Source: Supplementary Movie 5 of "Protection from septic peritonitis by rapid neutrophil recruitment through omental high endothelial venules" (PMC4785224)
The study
The authors film the exposed greater omentum, a fatty, vascularised abdominal organ, in living, anaesthetised mice. They ask where and how neutrophils leave the blood during acute abdominal inflammation. The omentum contains immune cell clusters called milky spots, which have specialised vessels, high endothelial venules (HEVs), as well as conventional postcapillary venules.

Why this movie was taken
It records two types of site in one field of view over a long period. The mouse is LysM-eGFP, treated with the inflammatory cytokine TNFα at time 0. Only the GFP channel is shown, in greyscale: neutrophils are bright (GFP-high), and milky spots have a low background from dim (GFP-low) macrophages. Vessel walls and HEVs are not labelled in this channel. A milky spot is on the left and a conventional postcapillary venule on the right. Low-magnification intravital microscopy; the printed clock runs from 00:00 to 104:48 (min:s), about 16 s per frame if evenly spaced. Scale bar 100 µm.

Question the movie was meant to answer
After TNFα, when and where do neutrophils accumulate, and how does this compare between the milky spot and the conventional venule?

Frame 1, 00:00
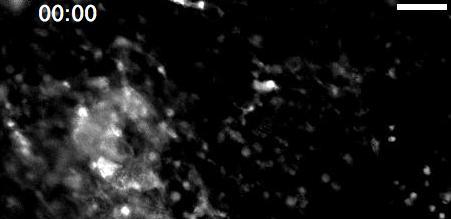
The omentum is at rest, with resident myeloid cells in place and little sign yet of neutrophil recruitment. The milky spot is a leukocyte cluster embedded in fat and fed by its own vessels, including HEVs, whose tall endothelium in lymph nodes is specialised for admitting lymphocytes. Its GFP-low macrophages give the broad, hazy glow here, and the few compact, brighter bodies within it are probably neutrophils or clumps of them, though overlapping macrophages could also look this way at low magnification.

Between the milky spot and the conventional venule the tissue is much sparser: mostly dim, scattered cells, probably resident macrophages. One bright body there, some 200 µm short of the venule side, is 40–50 µm long, too large for a single neutrophil, so it is more likely a small group of cells or a large resident cell. At the venule side itself only a few small bright cells lie apart from each other, too few to trace a vessel wall.

TNFα is known to make endothelium display selectins, integrin ligands and chemokines, so that passing neutrophils roll, arrest and crawl out. Switching on these genes takes tens of minutes to hours, so a delay is expected. The experiment asks whether both sites capture neutrophils on the same schedule. Since the milky spot starts with a higher background, new GFP-high cells matter more than its overall brightness.

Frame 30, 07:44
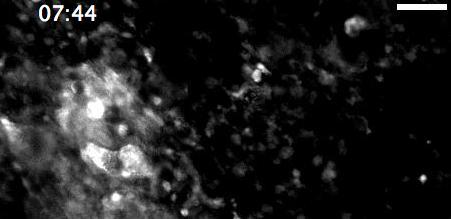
Neutrophil recruitment has not built up at either site, but neutrophils already travel along the conventional venule. In the first three minutes up to about a dozen small, bright cells at a time are strung obliquely along the venule side, in new places every 16 seconds, and by 06:24–07:44 only none to two remain. Cells that look sharp in one frame and are gone in the next fit rolling rather than arrest. This is too early for TNFα-induced genes; surgical exposure alone makes leukocytes roll on stored P-selectin in mouse cremaster venules (PMC4396399), and the same may happen here. The later fall could mean less rolling or a change of focus.

In the milky spot, one to three compact GFP-high bodies, probably neutrophils, sit beside a small dark gap between 01:36 and 03:28, then thin out, which suggests brief holding rather than lasting arrest. Larger bright bodies flare and vanish within a frame or two around 05:20–05:52. The round body now in the milky spot is about 35 µm across, so it too is more likely a passing clump or an out-of-focus cell than one neutrophil. Its broad lower patches look brighter, but tissue and focus shifted over these minutes, so this is weak evidence for new cells.

In the tissue between the sites, the long bright body resolved into smaller parts, supporting a cell group.

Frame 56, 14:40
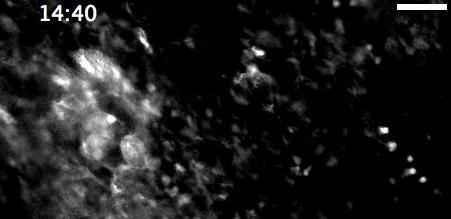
Neutrophils are again interacting with the conventional venule, though they do not yet seem firmly held. After the lull, compact GFP-high bodies return to the venule side after about ten minutes, first as a tight, elongated group at 11:12, then as scattered cells. By 14:40 five form a line about 125 µm long, on the same oblique course that cells followed in the first minutes, so the line very probably marks the venule. Their positions differ at each frame or so, fitting rolling or brief adhesion, which selectins typically support before integrins arrest cells. The vessel is unlabelled, so crawling outside it remains possible.

In the milky spot, the large round body vanished within about a minute, arguing against a stable clump. A bright elongated patch along its upper edge persists from 10:08, but it emerged as focus changed, so new recruitment there is unproven. One compact cell, probably a neutrophil, holds its place beside a dark gap for nearly two minutes up to 14:40, longer than any cell stays put at the venule. Neither site shows sustained accumulation yet.

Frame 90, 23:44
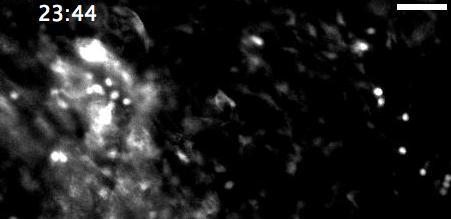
Neutrophils are now probably beginning to accumulate in the milky spot, while the conventional venule still seems to catch and release them. From about 19 minutes, large GFP-high bodies, probably small clusters, appear beside the milky spot's dark gap. By 20:48 the patch on its upper edge is intensely bright, and it stays so through 23:44. Neighbouring macrophage structures remain similarly sharp, so focus alone is unlikely to explain this; recruitment there is now better supported.

The grouping is still fluid. A bright band runs down from the patch at 22:08 but is gone by 23:44, when several single cells border the gap and an irregular mass about 60 µm long lies below. Cells may be adhering and crawling along a vessel, possibly an HEV, though entry into tissue cannot be judged.

Near the venule, numbers fluctuate without a steady rise: about ten cells at 16:16, fewer at 17:36, eight at 23:44. Their changing positions along a roughly similar course strengthen the case for rolling or brief adhesion.

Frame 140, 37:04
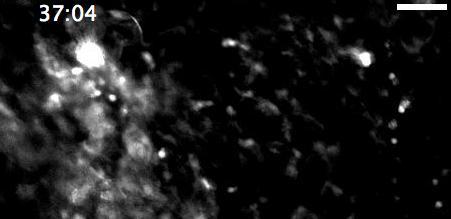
The milky spot keeps a bright focus, probably of neutrophils, through this whole interval, while the conventional venule still fails to retain the cells it catches. The intense patch on the milky spot's upper edge becomes a compact, rounded mass about 55 µm across. Its lobed outline at 25:52 fits many packed neutrophils, although saturation hides single cells, so its content is inferred. Cells may be collecting at a permissive vessel segment, possibly an HEV, or swarming just outside it, since neutrophils elsewhere release LTB4 that draws in others (PMC7372224).

Retention is local. A chain of cells beside the dark gap at 25:52 has rearranged by 28:16, but from 35:12 one compact neutrophil keeps its place there, suggesting adhesion. The irregular mass below fades to a macrophage-like haze by 30:24, just as tissue and focus shifted, so that loss is uncertain.

Near the venule, roughly ten cells at 28:16 and 30:24 dwindle to a few dim ones at 32:32, then a loose line re-forms by 37:04. Taken together over the interval, their positions fill one oblique strip about 60 µm wide, densest along both borders, as expected of cells rolling along the walls of a single wide venule. None keeps its place.

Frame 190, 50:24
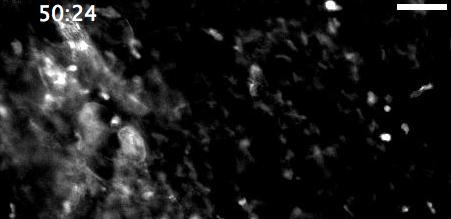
Single neutrophils now arrest and crawl at the conventional venule, while the milky spot's bright focus loosens. The mass on its upper edge shrinks by about 40% around 40–41 minutes, stays packed until about 46:00, then gives way to a streaked band by 50:24. Neutrophils probably dispersed or crawled away, but the dark gap sharpened meanwhile, so a shift in focus or tissue may account for part of the loss. Bright bodies remain clustered on the adjacent flank. One probable neutrophil keeps its place beside the dark gap throughout, suggesting integrin-type arrest. Another appears nearby by 48:16 and, if it is the same cell at 50:24, moved about 25 µm in two minutes, a plausible crawling speed.

At the venule, about a dozen cells trace a path some 300 µm long at 43:44, but only about half as many remain by 50:24, so most are still released. Three differ. One holds its site on the lower course from about 42 to 48 minutes. One creeps about 70 µm along the far border between 44:48 and 47:28, near 25 µm per minute, a fast crawl but far slower than rolling. The third settles about 65 µm beyond that border by 41 minutes and stays, stretching and dimming after 47 minutes. It may lie in a side branch or in tissue.

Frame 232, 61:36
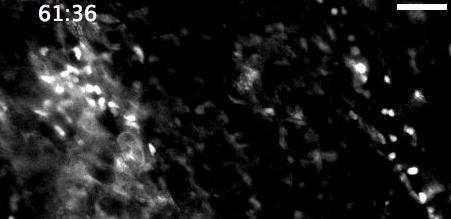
The milky spot now gathers many separate neutrophils, its clearest accumulation so far, though the build-up came in waves. About eight packed cells appear on its flank at 52:16, only a few remain at 54:08–56:00, and numbers climb again from 57:52. By 61:36, some 15–20 bright cells, several elongated, are strung over nearly 200 µm down to the dark gap. This fits adhesion and crawling along a vessel, possibly an HEV, but exit into tissue cannot be judged. Beside the large round body, one bright cell, if the same throughout, advances about 50 µm in four minutes, a typical neutrophil crawling speed.

A saturated mass also lights up from 53:20 to about 59:00, then fades. It lies some 30 µm farther out than where the upper mass was lost, looks grainy and is split by a dark line, so it could be the same cells in shifted tissue or a different body, and neither its return nor its loss can be read as recruitment.

At the venule, about a dozen bright cells and a dimmer row now trace a course of roughly 250 µm. One or two bright bodies occupy the spot beyond the far border for almost the whole interval, dimming only around 54–55 minutes. Retention has therefore begun at one small site, while cells on the main course still come and go.

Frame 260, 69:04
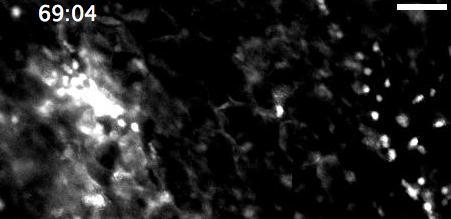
The milky spot now packs neutrophils into a dense band, its strongest accumulation so far, assembled in about five minutes. Numbers first dip, with only loosely spaced cells along the flank at 64:00. By 65:20 cells form a nearly continuous chain, which thickens until, at 69:04, it is a saturated band about 130 µm long with single cells at its ends. Distinct cells merge into it while the dark gap stays recognisable, so focus alone is unlikely to explain the rise, though blur and saturation exaggerate its size. The elongated shape on the earlier route fits arrest along one vessel segment, possibly an HEV, probably with arriving cells outpacing release; swarming just outside it remains possible.

At the venule, numbers also rise, in two steps. About two dozen cells line it at 62:40, packed closest at the lower end, drop to about 15 at 64:00, and recover to about 20 by 69:04. Most stay within the strip about 60 µm wide that fits one wide venule, and change position between frames, as rolling or briefly adherent cells would. At 64:16–64:32 a short row leads from its far border to the outer spot, which fits a side branch joining the venule. Only on the lower course does a small group stay together, so capture is rising there but without comparable packing.

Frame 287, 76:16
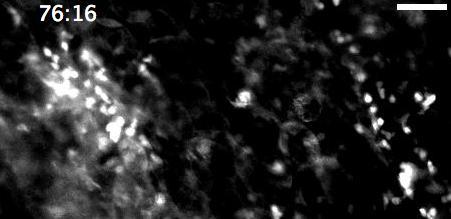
Neutrophils now persist in the milky spot as a redistributing population, while the conventional venule shows its first convincing retention of groups of cells. The dense band was brief: by 70:24 it had opened into separate cells and smaller clusters. A packed group re-forms at its upper end through 72:32–73:52, and by 76:16 roughly 20 distinguishable cells remain along the flank, with a new clump about 50 µm long beside the dark gap. Cells probably adhere, crawl and regroup there, inside or just outside an HEV; blurring of neighbouring cells may have exaggerated the continuous band.

At the venule two sites hold. Bright cells occupy much the same lower stretch throughout, forming a curved chain at 72:32, a short string at 73:52 and a packed mass about 65 µm long by 76:16. Beyond the far border, the outer spot empties for about a minute near 69–70 minutes, then refills by way of an oblique row reaching the main course, and packs into a compact cluster from about 74 minutes. This suggests that TNFα-activated endothelium is beginning to support firmer arrest, although individual cells may be exchanging and swarming outside the vessel is possible. Elsewhere on that side, cells stay loose and shifting, so retention is patchy and less extensive than in the milky spot.

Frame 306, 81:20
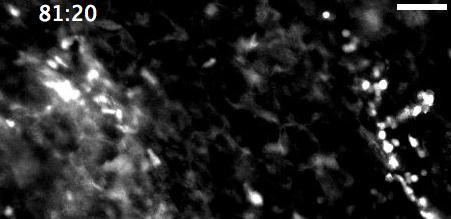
Neutrophils now line the conventional venule in a branched pattern, which favours a side vessel joined to the main one over cells scattered in tissue. By 81:20 a chain runs roughly 300 µm, met by a side row of about 100 µm. The side row's outer cluster keeps its place throughout, becomes a rounded group by 78:56, then connects to the main chain by cells that appear by 80:32. Cells may be adhering in a tributary and at its junction, where slower or disturbed flow can favour capture.

One elongated cell holds its position from about 79 minutes, suggesting firm arrest, but most others rearrange within a minute. The packed mass lower down thins to about half its size by 77:20, yet an elongated group about 50 µm long stays along the vessel border until about 79:44, so that stretch keeps holding cells while some leave.

In the milky spot, the upper cluster stays intense while the flank thins to fewer distinct cells. The dark gap blurs after 79:44, so a focus or tissue shift may explain part of this loss.

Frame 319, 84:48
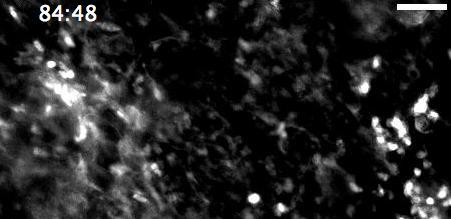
Neutrophils at the conventional venule shift from a line into separate clusters, so capture there is becoming patchy but more persistent in places. The outer cluster of the side row stays bright throughout, the best case so far for local retention on this side, although its changing outline suggests that its cells move or exchange. The cells bridging it to the main chain are gone by 82:24, so this route fills only intermittently: cells may pass along a side vessel, or crawl through tissue, without stopping on the way.

The main chain loosens by 83:12 as cells spread between the venule's two borders, and the elongated cell is no longer secure at its site. By 84:48 one group mid-course nearly spans the vessel's width and another gathers lower down. Cells may be collecting at adhesive vessel segments, or swarming just outside; without a wall label, exit cannot be judged.

The milky spot's upper cluster persists while flank cells become fewer, and its bright area falls to its lowest since the dense band. Surrounding structures changed focus after 83:44, so that loss, and part of the venule regrouping, remains uncertain.

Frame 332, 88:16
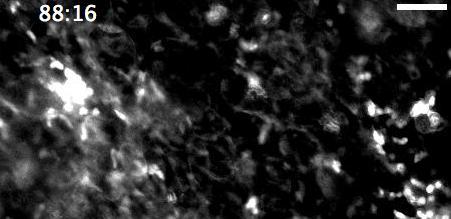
Neutrophils in the milky spot gather again into one dense focus, while those at the conventional venule mostly keep redistributing around a few holding sites. The milky spot's upper band thickens from about 86 minutes, and by 88:16 is a saturated mass some 85–90 µm across with single cells at its lower edge. Cells probably converged by crawling or swarming, inside or just outside a vessel, possibly an HEV. The flank below holds fewer bright cells, but whether they fed the mass cannot be traced.

At the venule, the mid-course group breaks up within half a minute. Cells then bridge the side row's outer cluster to the main course at 85:52–86:24, and most of that bridge is gone by 87:12. Because this route also filled around 80:32–81:20, a side vessel joined to the venule is the simplest reading. The outer cluster and a mid-course bright spot persist, suggesting local adhesion, whereas the lower group opens from a clump into separate cells.

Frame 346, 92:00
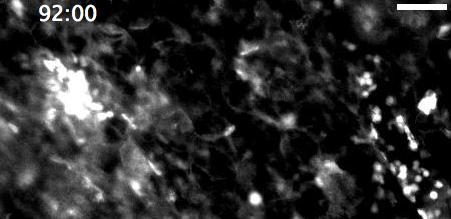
Neutrophils now show lasting retention in the milky spot, while along the conventional venule they spread out in rows around a few sticky sites. The milky spot's saturated mass stays in place throughout and lengthens into a lobed band about 140 µm long, with separate cells trailing to the dark gap by 92:00. One elongated cell beside the gap barely moves, suggesting firm integrin-type arrest. The band's growth toward the gap probably reflects cells arriving or crawling, inside or just outside a possible HEV, though the gap sharpening again may have helped reveal the tail.

At the venule, the outer cluster contracts to a compact mass of about 40 µm, and its bridge fades by 89:36. A short row of cells forms from 90:40, roughly parallel to the main course and 50–60 µm from it. That spacing matches the width of the strip along which cells have travelled since the start, so the two rows probably mark opposite walls of one wide venule, with the outer cluster on a branch from its far side. The lower group thins, then refills by 91:28, while another gathers upstream or downstream at the upper end, so capture is widespread but loosely held.

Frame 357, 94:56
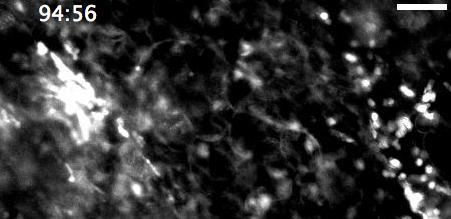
Neutrophils at the conventional venule now loosen their longest-lived cluster without abandoning it, while the milky spot keeps its dense focus. The outer cluster beside the venule stays packed until 93:52, its outline turning spiky as it briefly touches the neighbouring row. By 94:24 it has opened into several separate bodies, but its site stays occupied and its bright area falls by no more than about a third. Some cells probably crawled apart, through weaker adhesion or a fading shared signal, while the rest stayed.

Along the lower main course, neutrophils form a single-file string of roughly 100 µm by 93:04–93:52, then pack into a thicker group by 94:56. Single file fits adhesion along a vessel wall, and thickening fits new arrivals outpacing release. One slender cell mid-course barely moves, suggesting firm arrest.

In the milky spot, the mass shows separate cells at its margins, then elongated, finger-like projections by 94:56. These probably reflect crawling neutrophils aligned along a vessel or tissue fibres, although the dark gap's blurring means focus may contribute.

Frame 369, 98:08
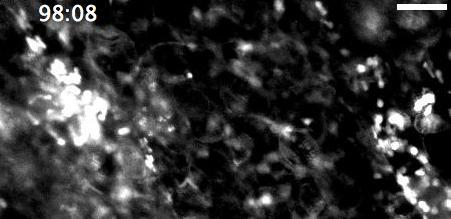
Neutrophils stay concentrated in the milky spot while their packing there loosens, and at the conventional venule they hold the same few sites but keep exchanging around them. The milky spot's finger-like projections last until about 96:32. From 97:04 the mass becomes rounded clumps over roughly 170 µm, and another small clump forms beyond its upper end. Its total bright area hardly changes, so cells probably crawled and regrouped rather than left, inside or just outside a vessel; with blurring of the dark gap, focus may add to the change.

At the venule, a packed outer cluster stays bright throughout. It is joined to the main course by a row of cells about 70 µm long at 96:00, loses it by 97:04, then is compact again. A repeatedly filled route fits a joined vessel, though crawling through tissue is possible.

Lower down, neutrophils keep lining one oblique border, and by 98:08 a second row bounds a dark space beside it. Since these rows follow the two borders of the venule's course, the space is probably its lumen, although an adipocyte lying over the vessel is not excluded.

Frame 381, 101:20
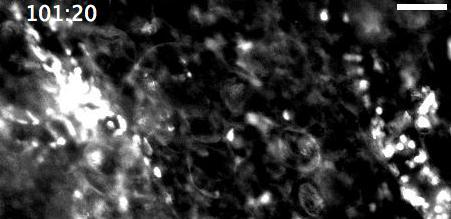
Neutrophils re-form a dense focus in the milky spot, so the loosening I noted last time was brief. The rounded clumps merge again from about 99 minutes. By 101:20 a saturated core has strings of separate cells at both ends, together tracing an oblique course of nearly 400 µm, which strengthens the case for adhesion along a vessel, possibly an HEV. Slender, curved cells beside the core keep roughly their sites from 99:12, which suggests adherent or slowly crawling cells, inside or outside the vessel. Finer detail may partly reflect focus.

At the venule, neutrophils briefly file around a dark space about 65 µm across at 98:40. The space lies within the venule's course, and the file follows its two borders, so the cells probably line the walls around an open lumen; an adipocyte pressed against the vessel is a less likely alternative. The arc breaks into separate cells by 100:48. The outer cluster's bridge fills again at 98:40–99:12, then mostly empties, while the cluster and the lower oblique row persist: stable holding sites with mobile occupants between them.

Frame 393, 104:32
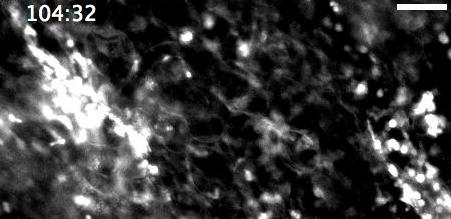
Neutrophils extend their dense focus along the milky spot's oblique course, while the conventional venule keeps its scattered holding sites. Separate cells beside the core form a curved link to the lower chain by 102:56, then pack into a clump about 60–70 µm long by 104:32. Individual cells become visible within the core, but the focus as a whole widens and its bright area grows by about a fifth, so cells are being added rather than only moved, though rising haze exaggerates the gain. Probably cells crawl and adhere along one vessel, possibly an HEV, though swarming just outside it would look similar.

At the venule, the outer cluster persists as two adjoining clumps, but no bright bridge refills. On the opposite border, a packed group loosens while a slender process, some 40–50 µm long, appears by 102:56 and stays. It may be a stretched neutrophil or several aligned along a wall; a resident perivascular cell is also possible.

Over the movie, sustained accumulation came earlier and denser in the milky spot. The venule carried cells from the first minutes, held single ones from about 40 minutes, and retained groups only after about 70 minutes. Exit from blood remains unproven here.

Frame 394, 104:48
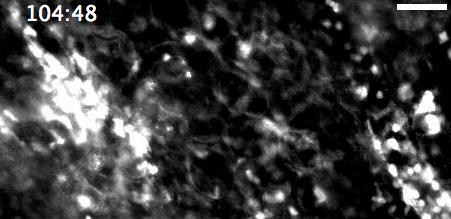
Neutrophils keep the same holding sites at the end of the recording, and over these 16 seconds the venule shows held and mobile cells side by side. Along its oblique border, the slender process, the bright body at its base and the spindle-shaped cell below stay fixed, suggesting firm arrest or a resident cell in the case of the process. Just inside that border, the round cell shifts by about 10 µm, one bright cell beside the dark space is lost, and a neighbouring pair rearranges by up to 20 µm. If these are the same cells, that outpaces usual neutrophil crawling and fits slow rolling, although exchange or a small focus change could look similar. The outer cluster's two clumps remain packed.

In the milky spot, the core and lower clump hold their places, but the link between them opens slightly, so that bridge was transient. Retention therefore remains densest there, with exit from blood still unresolved.

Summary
TNFα is known to make venular endothelium display selectins, integrin ligands and chemokines, so that passing neutrophils roll, arrest and leave. Here, resident macrophages filled the milky spot at 00:00, with few obvious neutrophils at either site. From about 19–21 minutes, neutrophils probably gathered on the milky spot's upper edge, forming a rounded mass by 37:04 in which single cells could not be resolved. Separate neutrophils then came and went in waves along its flank, with a dense band at 69:04 and a focus that lasted from about 88 minutes. Its bright area grew several-fold after 84 minutes, exaggerated by rising haze, and by 104:48 it was a broad oblique band with a second clump below. This suggests retention along a vessel, possibly an HEV, or swarming just outside it.

At the conventional venule, neutrophils passed from the first minutes along one strip about 60 µm wide, densest at its borders, probably rolling or adhering briefly along both walls. Surgical exposure alone can cause such rolling in other venules (PMC4396399). Single cells arrested or crawled from about 40 minutes, one of them on a side branch. Numbers rose from about 61 minutes, groups were held from about 70 minutes, and by 81:20 cells traced a branched course. Later they exchanged around a few holding sites.

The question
This movie answers the question partly. Neutrophils accumulated first in the milky spot, probably from about 20 minutes and as a compact, unresolved mass by 37:04, when the venule held no cell in place. Resolved cells made milky spot accumulation plain by about 60 minutes. At the venule, single cells stayed from about 40 minutes, but groups did so only after about 70 minutes. By 104:48 both sites held many neutrophils, packed more densely in the milky spot, so the difference lies in timing and density rather than presence. This agrees with other work, in which the first wave of neutrophils left omental vessels through milky spot HEVs (PMC11196655). Saturation, macrophage background, haze and focus shifts prevent reliable counts. One field without an untreated control cannot show that TNFα caused the difference. Unlabelled vessels leave HEV involvement and exit from blood unproven.

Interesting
Neutrophils in the milky spot gathered in waves, with dense phases at 69:04 and from 88:16 and looser ones between. This could reflect swarming with self-limiting signals, or changing blood flow. I am moderately sure of the regrouping, less of its cause, since focus moved. Volumetric imaging with LTB4-receptor blockade would test it.

The spot beyond the venule's far border first held a body at about 40 minutes, emptied briefly near 69–70 minutes, and kept a cluster from about 74 minutes to the end. Cells repeatedly filled a route between it and the venule. A junction with a side vessel or a perivascular cell may make that site adhesive. I am fairly sure the site recurs, but unsure why. Labelling endothelium, pericytes and ICAM-1 while measuring flow would help.

Neutrophils in the milky spot formed finger-like projections at 94:56 and a broad oblique band by 104:48, while the tissue between the two sites gained only scattered bright cells. They may be confined to vessels or guided by fibres or chemokines. I have low confidence in which. Vessel dye, collagen imaging and tracking of single photoconverted cells would separate these possibilities.

